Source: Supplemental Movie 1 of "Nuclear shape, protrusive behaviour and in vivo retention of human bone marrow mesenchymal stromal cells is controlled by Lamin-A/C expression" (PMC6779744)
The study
The authors compare cultured human mesenchymal stromal cells (MSCs), which are used in cell therapies, with other primary human adherent cells of mesodermal origin. They look at cell movement, adhesion and the nucleus.

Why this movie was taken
It is part of the basic comparison of single-cell movement on a flat surface. Four panels, left to right: adult bone marrow MSCs (ABMSC), fetal bone marrow MSCs (FBMSC), human umbilical vein endothelial cells (HUVEC) and human skin fibroblasts. All are untreated, plated sparsely on fibronectin-coated plastic (20 µg/ml bovine fibronectin in the standard assay) and left to adhere for about 4 h before filming at 37 °C, 5% CO2. Phase contrast, no fluorescent marker. The printed clock (h:m) runs from 00:00 to 15:45 over 64 frames, so about 15 min per frame; the paper's text describes 12 h of imaging at 30 min intervals. Scale bar 100 µm.

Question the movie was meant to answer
How do individual cells of each type move over the surface, and do the four types differ in speed and distance travelled?

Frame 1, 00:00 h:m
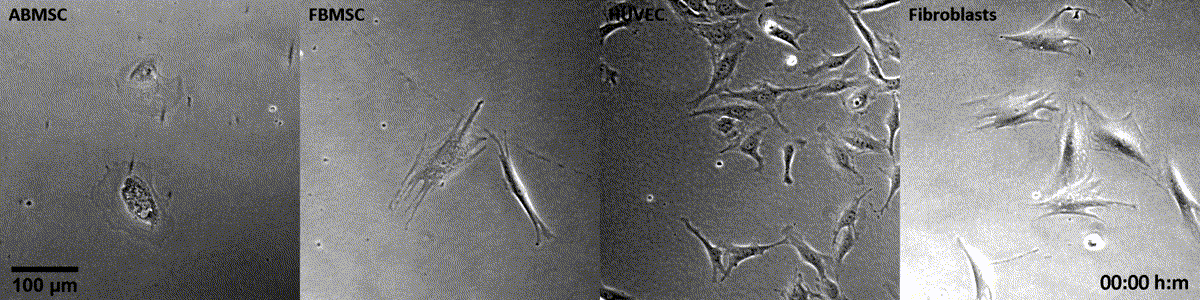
These cells crawl by gripping fibronectin through integrins, mainly α5β1 and αv types in other work. Actin polymerisation pushes a thin lamellipodium forward, new adhesions link it to the substrate, and myosin II contracts the stress fibres to pull the nucleus and release the rear. Net travel depends on how well a cell keeps one front and how readily its old adhesions let go, and the movie will compare this balance across four cell types.

About four hours after plating, nearly all the cells have attached and spread, but they are polarised to different degrees. The two adult MSCs have spread a broad, very thin lamella around a thick, granular centre, with no obvious front. One fetal MSC is flat and drawn into several straight, parallel processes, probably tensioned between adhesions; its neighbour is a narrow spindle, thick enough to look phase-bright, with fine processes at the end nearest the first cell. The fibroblasts are elongated with tapered, often multiple tips, and one rounded cell nearby is either poorly attached, dividing or dying.

The HUVECs are smaller and much more crowded, many already touching, so contacts with neighbours may steer or restrain them more than the isolated MSCs. A single frame gives shape only; speed and direction are still unknown.

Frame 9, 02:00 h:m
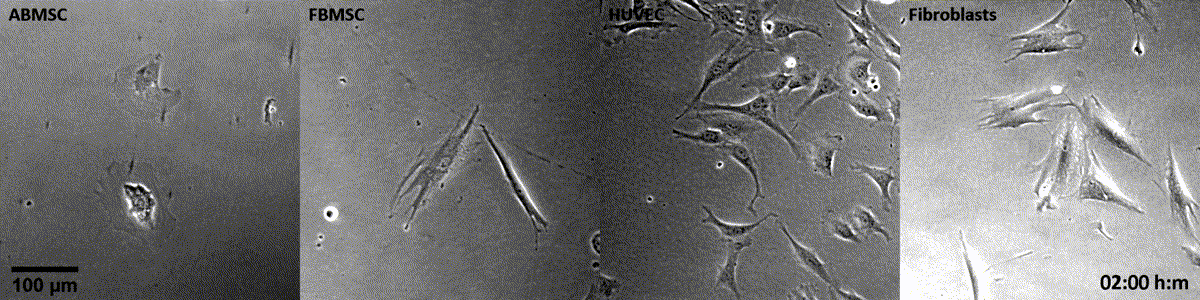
The HUVECs are already reorganising most, while the MSCs and most fibroblasts mainly remodel their edges in place. HUVECs swing their long axes, extend and withdraw tails, and shift by up to roughly a cell length in two hours, opening some contacts and forming others. Such quick turnover probably means their adhesions assemble and release readily, though crowding may contribute.

The adult MSCs barely travel. The upper one reshapes its rounded lamella into an angular, lopsided one, perhaps an early attempt at polarity; the lower one draws its granular body into a more compact, phase-bright mass, consistent with contraction against a persistent lamella. The flat fetal MSC draws its processes together without moving. The spindle-shaped fetal MSC keeps a process bent toward that neighbour until 01:00 and has pulled it straight by 01:15, so it probably let go of one adhesion or cell contact under tension.

Within the fibroblast cluster, one many-tipped cell becomes a triangle with a broad edge, probably consolidating several protrusions. The rounded cell I flagged vanished within 15 minutes, leaving no daughters, so it was probably loosely attached or floating.

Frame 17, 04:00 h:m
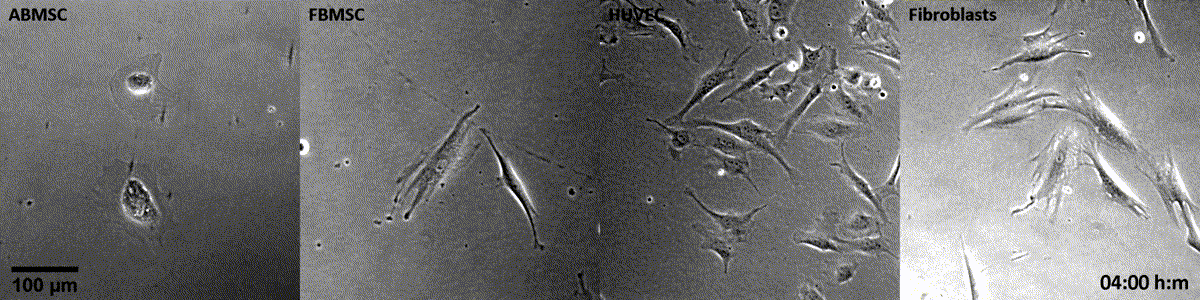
The HUVECs keep turning over contacts and direction, and one now probably divides, whereas both MSC types still reshape around nearly fixed positions. That HUVEC, beside a cluster of phase-bright beads, is a flat spindle at 03:30, a compact bright body at 03:45 and two small dark bodies side by side at 04:00, consistent with mitotic rounding and cytokinesis. The lower HUVEC spindle loses its thin link to its neighbours by 02:45, then swings and shifts away, showing that its rear adhesions can release.

The upper adult MSC gathers its body into a compact, phase-bright mass by 02:45, while its thin lamella stays spread, later as a fan to one side. Central contraction, probably myosin-driven, is therefore not producing travel, which fits persistent peripheral adhesion or a weak front. Rounding before division is possible, but this cell does not divide here.

The flat fetal MSC keeps its parallel processes, whose tips carry dark knobs from 03:15. Cytoplasm may be collecting at anchored ends, although by 04:00 some knobs lie just beyond the tips and could be retraction fragments or debris.

The triangular fibroblast narrows back into a spindle by 03:15, so its broad edge was not a lasting front; neighbouring fibroblasts align end to end.

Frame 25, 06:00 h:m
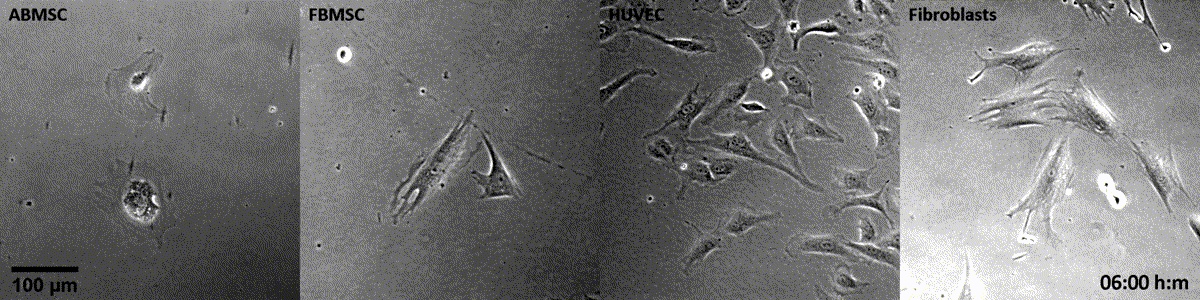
Two cells divide in this interval, first a HUVEC and then a fibroblast. The HUVEC is a flat spindle at 04:15, a bright sphere at 04:30 and two lobes at 04:45; two small daughters sit on the surface by 05:00 and have separated by 05:30. The fibroblast is the former triangle on the open side of the cluster. It is still a spindle at 04:45, has contracted into a compact, phase-bright body by 05:00, is round by 05:15, and at 06:00 is two bright lobes, consistent with cytokinesis. Rounding so quickly requires dismantling most adhesions while cortical myosin tension rises, so displacement during division is not crawling.

The spindle-shaped fetal MSC gives the clearest MSC repolarisation so far. It widens near its middle from about 04:15, and its long tail shortens and is gone by 05:45, leaving a triangle with a broad edge. Some of its adhesions can therefore let go. The round body passing nearby drifts with small particles, so it is floating.

The upper adult MSC flattens at 04:30–05:15, then recompacts by 05:45 without dividing, so its contraction is reversible and still yields little travel. Other HUVECs keep exchanging contacts; the lower pair separates into two spindles.

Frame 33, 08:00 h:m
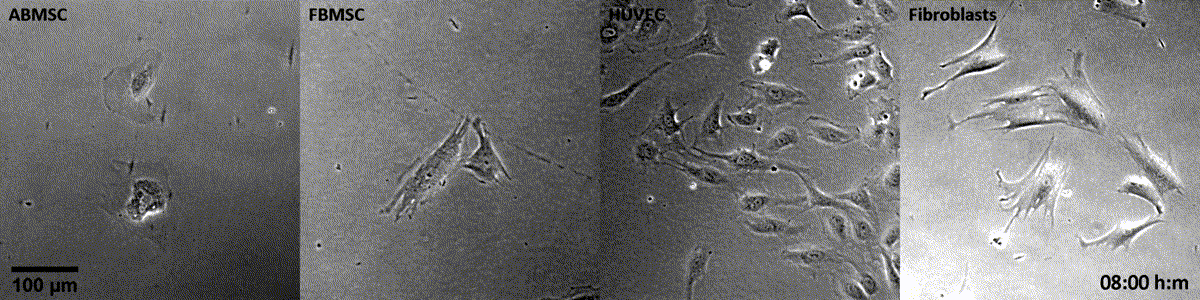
The dividing fibroblast completes cytokinesis, and its daughters quickly regain substrate grip. They are compact and paired at 06:15, separate and spread with pointed processes by 06:45, and elongated by 08:00. Rebuilding integrin adhesions probably lets them flatten and polarise; their separation partly reflects division, so it should not be counted simply as migration. Re-spreading may be a little slower than it looks, since the 06:30–06:45 step shows about two steps' worth of change in the fibroblasts and HUVECs. The uppermost fibroblast resolves into a forked spindle, while the lower many-tipped one splays into a star.

A HUVEC near the edge also appears to divide: it is a bright sphere at 07:30, two-lobed at 07:45 and two ragged, flattening bodies at 08:00. Another near a bead is compact and bright by 07:45 and two-lobed at 08:00, but whether it is dividing is not yet clear. A mid-field HUVEC contracts by 07:15 and is spread again by 07:45 without dividing, so contraction alone is readily reversible. A long HUVEC process now bridges to neighbours.

Both adult MSCs remain in place: the upper body flattens within its persistent lamella and the lower turns angular (the adult image at 06:15 is out of sequence and shows no real change). The triangular fetal MSC narrows and draws closer to its neighbour, its nucleus advancing about 30 µm, so its broad edge yields only slow travel.

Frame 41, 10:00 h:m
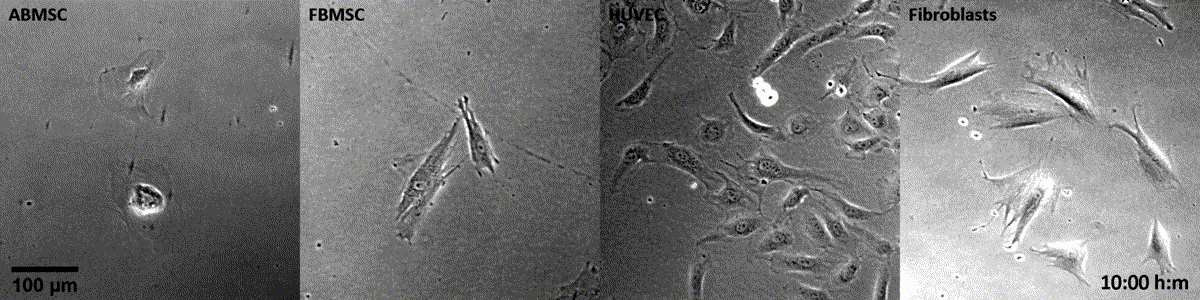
A HUVEC near the phase-bright bead rounds up, probably for mitosis: it is flat with a visible nucleus at 09:15, a bright sphere at 09:45 and two-lobed at 10:00, suggesting cytokinesis. The edge HUVEC's division is borne out, as two separate cells can be followed from about 08:30. The two-lobed HUVEC by the bead flattens with two dark centres at 08:15 but looks like a single spindle by 09:00, so its division remains unproven. Another contracts into a narrow rod between bright beads, then re-spreads by 09:45, again showing readily reversible adhesion.

The fibroblast daughters now crawl: each shifts roughly 90 µm in two hours, well after cytokinesis, and they move apart on different paths. Their switches between spindle and broad-edged shapes probably reflect repeated front formation and rear release.

The smaller fetal MSC narrows into a spindle by 08:45. Its front reaches about 30 µm beyond its neighbour by 10:00, while its nucleus advances about 25 µm, so it is polarising but still slow. The flat one consolidates its processes and its nucleus slips slightly the other way. A third fetal cell, glimpsed at the field edge earlier, reaches further in. The lower adult MSC compacts into a bright mass, yet neither adult cell goes anywhere.

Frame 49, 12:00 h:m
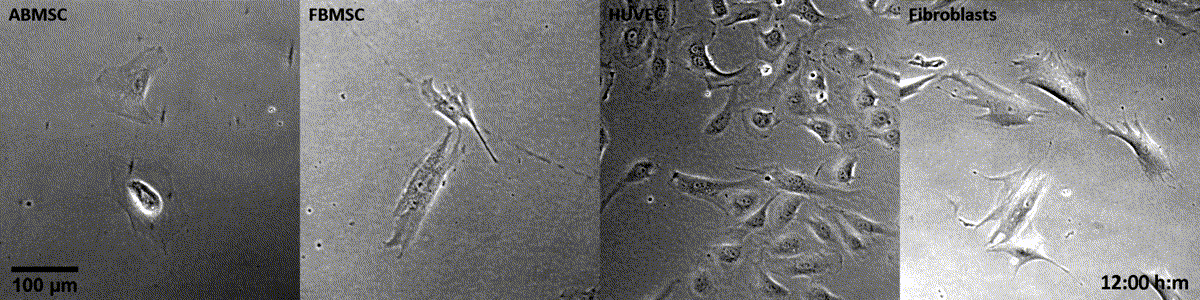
The HUVEC near the bead completes division: its bright lobes become two flat cells by 10:15, and one moves off by 10:45. A second HUVEC rounds at 11:30, is a bright doublet at 11:45 and a broad, flat patch with two dark centres at 12:00, probably daughters still side by side. Dividing HUVECs thus rebuild substrate grip within about 15 minutes. Non-dividing HUVECs keep swapping contacts.

The smaller fetal MSC now shows front–rear polarity and makes its fastest advance yet. Its nucleus moves roughly 75 µm in two hours behind a broad, several-pronged front, while its rear draws into a thin, straight tail whose tip barely moves. Traction at the front is therefore adequate to carry the body forward before the rear has released, with the tail simply stretching. Its flat neighbour stays put.

The upper adult MSC flattens into an angular sheet and the lower stays compact, both without clear travel. One fibroblast daughter crawls out of view; the other moves up against the many-tipped cell. The uppermost fibroblast also crawls most of the way out of the field on the opposite side, showing that long travel is not confined to recently divided cells.

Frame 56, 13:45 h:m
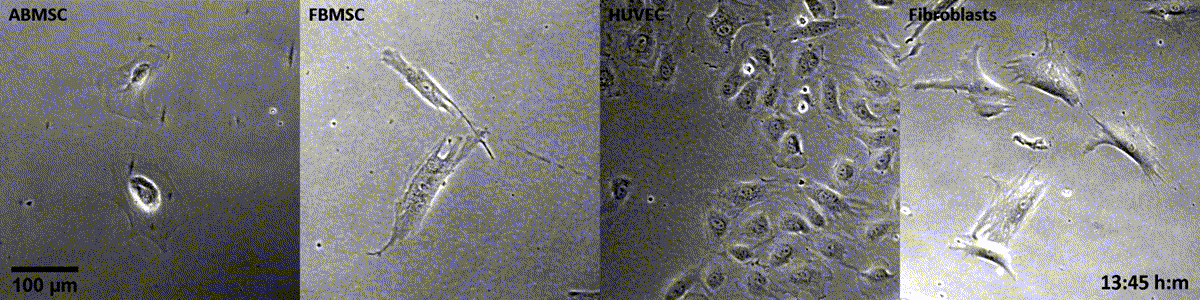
The smaller fetal MSC keeps its polarity and stays on one course, its nucleus advancing roughly 50 µm in 1 h 45 min while its several-pronged front narrows into a single leading process by 13:00. This is somewhat slower than the burst before 12:00, and the rear tip still has not released; the tail may add some drag, but it mostly just lengthens. The cell follows a faint line on the surface, so contact guidance may help it keep direction.

The flat neighbour's slender process stays in contact until about 13:15, then separates and shortens. A second process reaches the migrating cell's tail by 13:30 and lies across it at 13:45, its opposite end tapers, but its body hardly moves.

A HUVEC near the top, broad and apparently binucleate, shows the faster alternative: its long tail, drawn out by 12:30, is withdrawn by about 13:15, leaving a broad, rounded cell.

The upper adult MSC recompacts within its lamella at 13:45, again without travel. The upper-left fibroblast spreads from spindle to star, and two fibroblasts joined end to end come apart by about 13:30, so their contact or adhesions there can release. The clump drifting between them is probably floating material, not a migrating cell.

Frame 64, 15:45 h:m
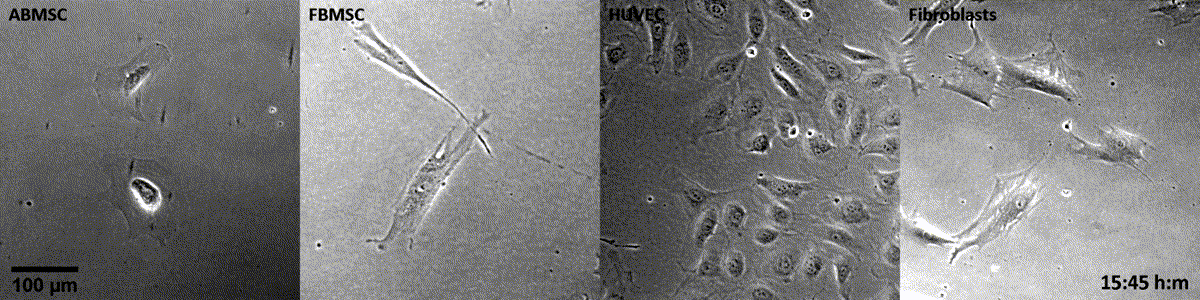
The smaller fetal MSC keeps travelling while its rear stays anchored: its nucleus advances roughly 55 µm in two hours, the same pace as just before. The front forks again by 14:15–14:30, so the single leading process was temporary. A spur beside the rear of its body withdraws by about 15:00, leaving a taper into a still-fixed tail. Contraction therefore clears some rear adhesions but not the last one. The flat neighbour keeps probing across this tail: the process already lying over it is reworked at about 15:00 and extends further beyond it by 15:45, without travel of the body.

The fibroblasts show fuller rear release. The small cell below draws in its trailing end and slides off the many-tipped one toward the field edge. The upper-left star presses and spreads against its neighbour, but its long process persists to 15:30 and has shortened by 15:45, partly because the cell's edge broadens along it.

HUVECs keep rearranging contacts. The upper adult MSC flattens and recompacts again, and the lower stays compact, without clear travel. Overall, HUVECs and fibroblasts change ground most readily, fetal MSCs vary and adult MSCs are nearly static, though two adult cells cannot establish a population difference.

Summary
These cells move by pushing out an actin-driven front, gripping fibronectin through integrins, contracting with myosin and releasing the rear. The adhesion molecules and motors are inferred, since phase contrast shows only shape and position. HUVECs extended, withdrew and exchanged contacts throughout, and by 15:45 many had changed from spindles into broader cells filling some former gaps. Several divided: clearly at 04:30–05:00 and 09:45–10:15, very likely at 07:30–08:30, and probably at 03:45–04:15 and 11:30–12:00. Fibroblasts alternated between spindles, stars and broad-edged shapes. One rounded by 05:15 and divided around 06:00, and its daughters had re-spread by 06:45 and each shifted roughly 90 µm between 08:00 and 10:00; undivided fibroblasts moved about 70–150 µm over the movie or left the field. The smaller fetal MSC reshaped near its starting place for about six hours, then crept and polarised, and advanced roughly 200 µm between 08:00 and 15:45, stretching an anchored tail, while its flat neighbour remodelled its processes without comparable travel. Both adult MSCs repeatedly compacted and flattened inside thin lamellae but stayed in place. Edge activity or contraction alone therefore did not produce travel; that required a lasting front, with at least partial rear release or a tail that could stretch.

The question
The movie answers this partly. HUVECs and fibroblasts changed ground most readily: after two hours the cell-covered area overlapped its earlier position by about 75% for adult MSCs, 60% for fetal MSCs, 45–50% for fibroblasts and 40% for HUVECs, where crowding alone would give nearly 30%. This mixes shape change with travel. Fetal MSCs were mixed: one averaged about 25 µm per hour after 08:00, unevenly (about 12 µm per hour at first, 37 between 10:00 and 12:00, then 28), so its net travel matched or beat most fibroblasts, while its neighbour barely travelled. The two adult MSCs occupy nearly the same positions from 00:00 to 15:45. This suggests adult MSCs are slowest, but two adult and two well-followed fetal cells cannot establish a type difference. HUVEC crowding and divisions also complicate comparison, and HUVEC identities are hard to follow across four-hour gaps. Ranking HUVECs against fibroblasts, or separating speed from net distance, needs tracking of many cells.

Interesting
First, the upper adult MSC compacts and flattens repeatedly (compact at 04:00, flat at 05:15, compact at 06:00, flat at 12:00, compact at 15:45) without dividing. Myosin contraction may be cycling against persistent peripheral adhesions. I am confident of the shape changes, but not of the mechanism or any regular period; the adult image at 06:15 is out of sequence and should be ignored. Live myosin and paxillin reporters with low-dose blebbistatin would test it.

Second, the migrating fetal MSC makes its fastest advance as its tail forms and keeps nearly 30 µm per hour while the tail stays anchored and its path follows a faint surface line. Forward traction may tolerate incomplete rear release, with contact guidance holding direction. The tail is clear; guidance is a guess from one cell. Laser-cutting the tail, and comparing patterned fibronectin lines with uniform coating, would separate these.

Third, HUVECs become broader and less spindle-shaped as the field fills, perhaps through maturing junctions and contact restraint. The shape trend is fairly clear, but time after plating could also explain it, and divisions add cells. Varying seeding density, imaging VE-cadherin and blocking it would distinguish these.

